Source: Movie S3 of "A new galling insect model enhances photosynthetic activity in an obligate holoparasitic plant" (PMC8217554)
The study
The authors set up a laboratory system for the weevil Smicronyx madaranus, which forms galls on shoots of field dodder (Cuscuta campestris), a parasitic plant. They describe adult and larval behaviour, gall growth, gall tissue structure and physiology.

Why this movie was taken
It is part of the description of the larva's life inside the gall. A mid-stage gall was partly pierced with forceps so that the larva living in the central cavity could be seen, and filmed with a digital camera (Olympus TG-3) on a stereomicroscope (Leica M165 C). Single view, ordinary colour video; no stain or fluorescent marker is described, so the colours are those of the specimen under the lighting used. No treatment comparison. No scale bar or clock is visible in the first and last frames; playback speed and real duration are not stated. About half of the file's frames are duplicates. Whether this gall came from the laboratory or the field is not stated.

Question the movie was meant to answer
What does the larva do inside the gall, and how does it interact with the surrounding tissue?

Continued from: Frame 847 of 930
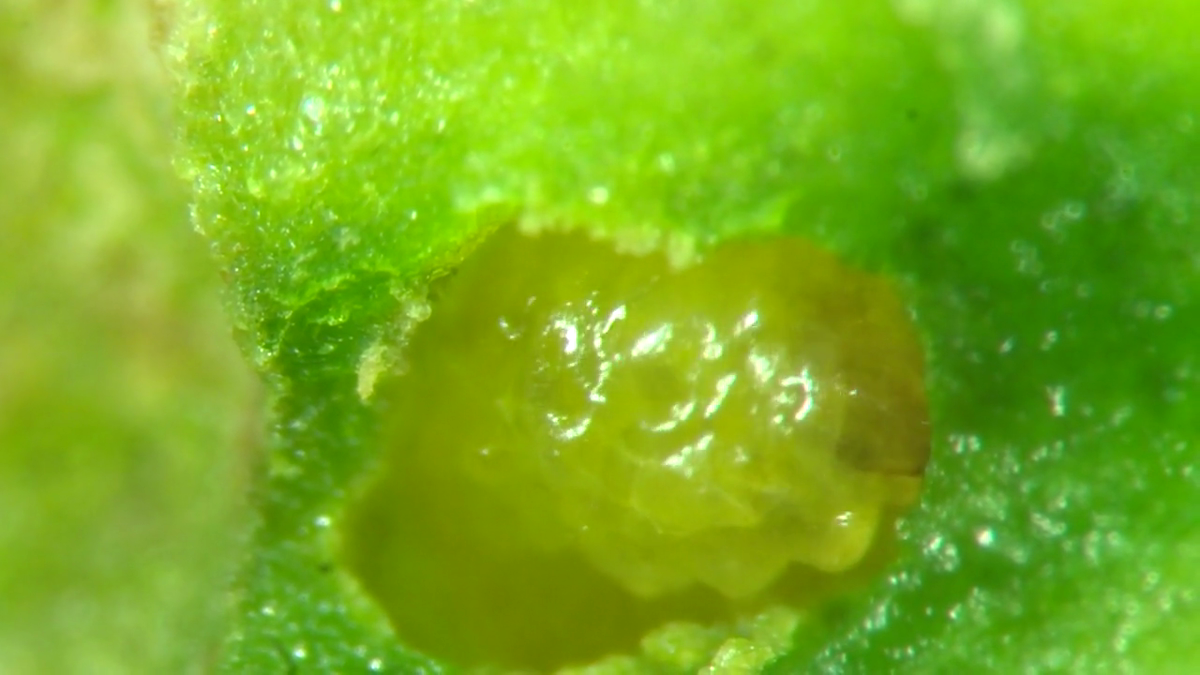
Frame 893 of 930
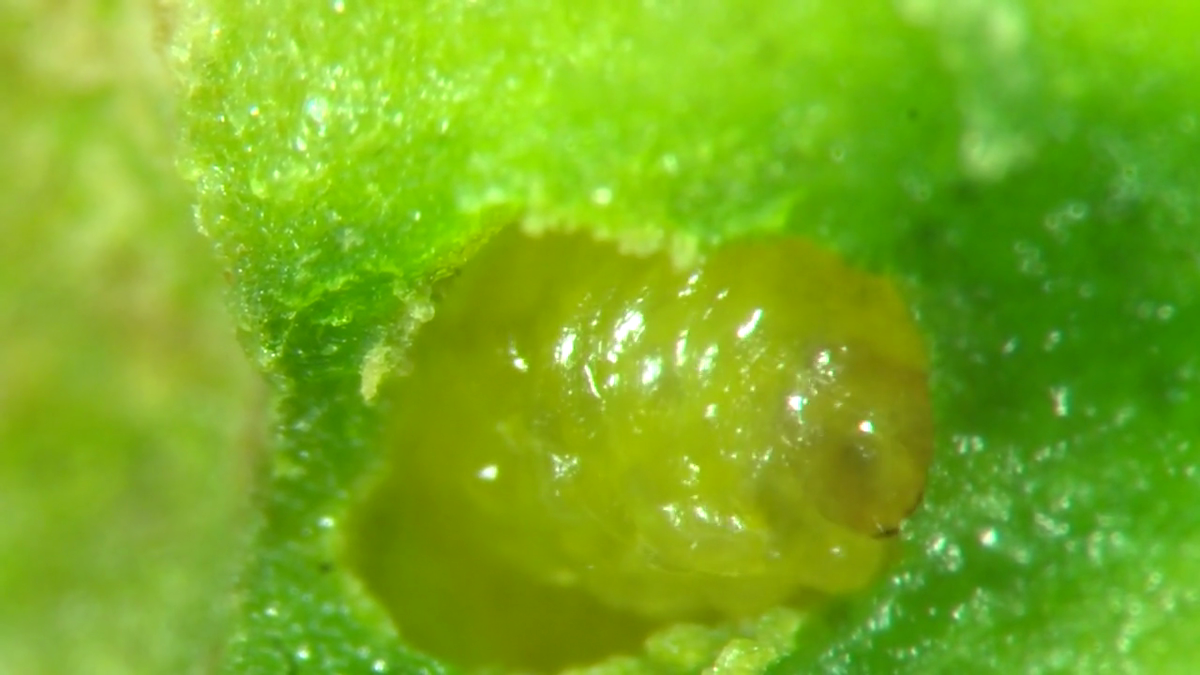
The larva ends its long bout at the hidden wall by rolling its head back out and carrying its jaws along the rim toward the crumbs, the same bout-then-shift pattern as before. The capsule first eases outward, and the dark mouth tips soon reappear at the rim. The head then rocks, sinking back slightly once, before it rolls further into view and ends with a narrow dark mouth edge at the rim, still short of the crumbs.

As the head emerges, the thoracic hood slips back, and the scalloped folds below smooth out and settle toward the crumbs, narrowing the gap. Front trunk muscles are probably relaxing, letting haemolymph redistribute and the folds spread, while neck muscles turn the head.

A diffuse, rounded shadow inside the capsule moves with it, again fitting jaw muscle, though pigment is possible. The larva's voluntary return into the light weakens sheltering as the reason for the bout, but no fragment is visible at its mouth, so feeding there remains unproven.

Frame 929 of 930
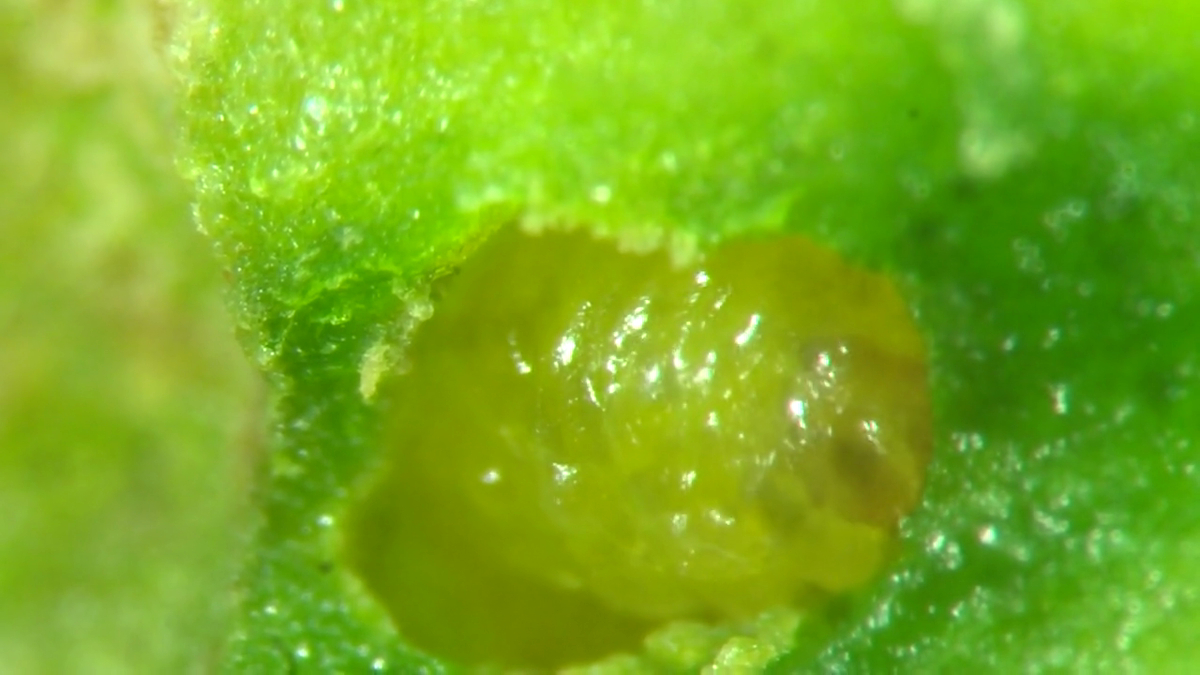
The larva rocks its head at the rim in a few small strokes, then turns its face back into the wall, so the emergence I called a shift toward the crumbs was at most a short move that stopped at this spot. For most of the interval the narrow dark mouth edge dips, partly disappears and returns at nearly the same place. In the last and fastest step, the capsule tips outward, the mouth edge leaves view and thoracic folds cover more of the head.

The shadow inside the capsule moves outward with it, still fitting jaw muscle. The trunk ridges shift only slightly while folds below the head re-form and smooth, so neck and front thoracic muscles probably do most of the work, with haemolymph filling the folds.

The movie ends with the larva active and returning again and again to its chamber wall, which makes feeding or scraping the likeliest reading. The crumbs persist and swallowing is never visible, so ingestion remains an inference.

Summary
The gall of the parasitic dodder encloses a legless weevil larva in a close-fitting chamber whose wall is within reach of its jaws. The larva works by bending its front end: neck and body-wall muscles probably aim the head, haemolymph pressure swells and extends the front segments, and hidden parts of the trunk brace against the chamber. Real durations are unknown, so times are frame numbers.

From frame 21 to about 270 the larva made repeated strokes at one stretch of rim, bringing its jaws into view roughly every 35–40 frames from about frame 100. It swung to a pale tag of torn wall tissue by 307, closed its jaws over it (327–349), dragged it upright (355–375) and returned to the rim by 399. It worked there, later with the thorax drawn over its head (459–519), touching the tag on the way, and returned to the tag (about 547–583). It then shuttled along the wall (597–687). Its longest bout with the jaws mostly hidden ran from about 697 to 847. It emerged by 893 and turned back into the wall by 929. The tag stayed attached and the visible rim kept its outline.

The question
The movie largely answers this. An active larva repeatedly brings its mandibles to the gall tissue, makes rhythmic strokes, and shifts to neighbouring sites. At 327–375 the jaws part astride the tag, close on it and pull it up, leaving it in a lasting new shape; this is the best evidence that they grip and tear tissue. Feeding is the likeliest reading. Other work reports that these larvae grow on starch-rich tissue inside the gall, and that killing them stops gall enlargement (PMC10816246).

The movie does not show a piece cut off or swallowed, and the jaws are mostly hidden during the longest bout. Clearing debris or fluid uptake remain possible. Opening and lighting the gall may have altered the behaviour, and without an undisturbed comparison this cannot be judged.

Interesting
1. The larva works in short bouts and revisits sites (307–399, 547–697). It may spread grazing and spare the wall, or be searching after disturbance. I am confident of the pattern, unsure of its purpose. Micro-CT of intact galls, or filming under dim red light, could separate these.

2. The thoracic hood covers the head in some bouts (459–519, 847), but strokes continue as it begins to withdraw (547–581), and the clearest bite came with the head fully extended. It may add thrust without being essential, or shield the head. Confidence is moderate. Tracking folds and jaws together while varying light would test this.

3. The gall wall is green, although field dodder is usually chlorophyll-poor, while the torn tag is pale and the larva yellow-green. In other work, *Smicronyx* galls on this dodder photosynthesise, most actively in the inner cortex, and chlorophyll is highest around the larval chamber (PMC8227743). Whether the pale tag is the starch-rich food tissue, and whether it tints the gut, are guesses. Starch staining of the chamber lining, gut dissection and ¹³CO₂ tracing into the larva could test this.

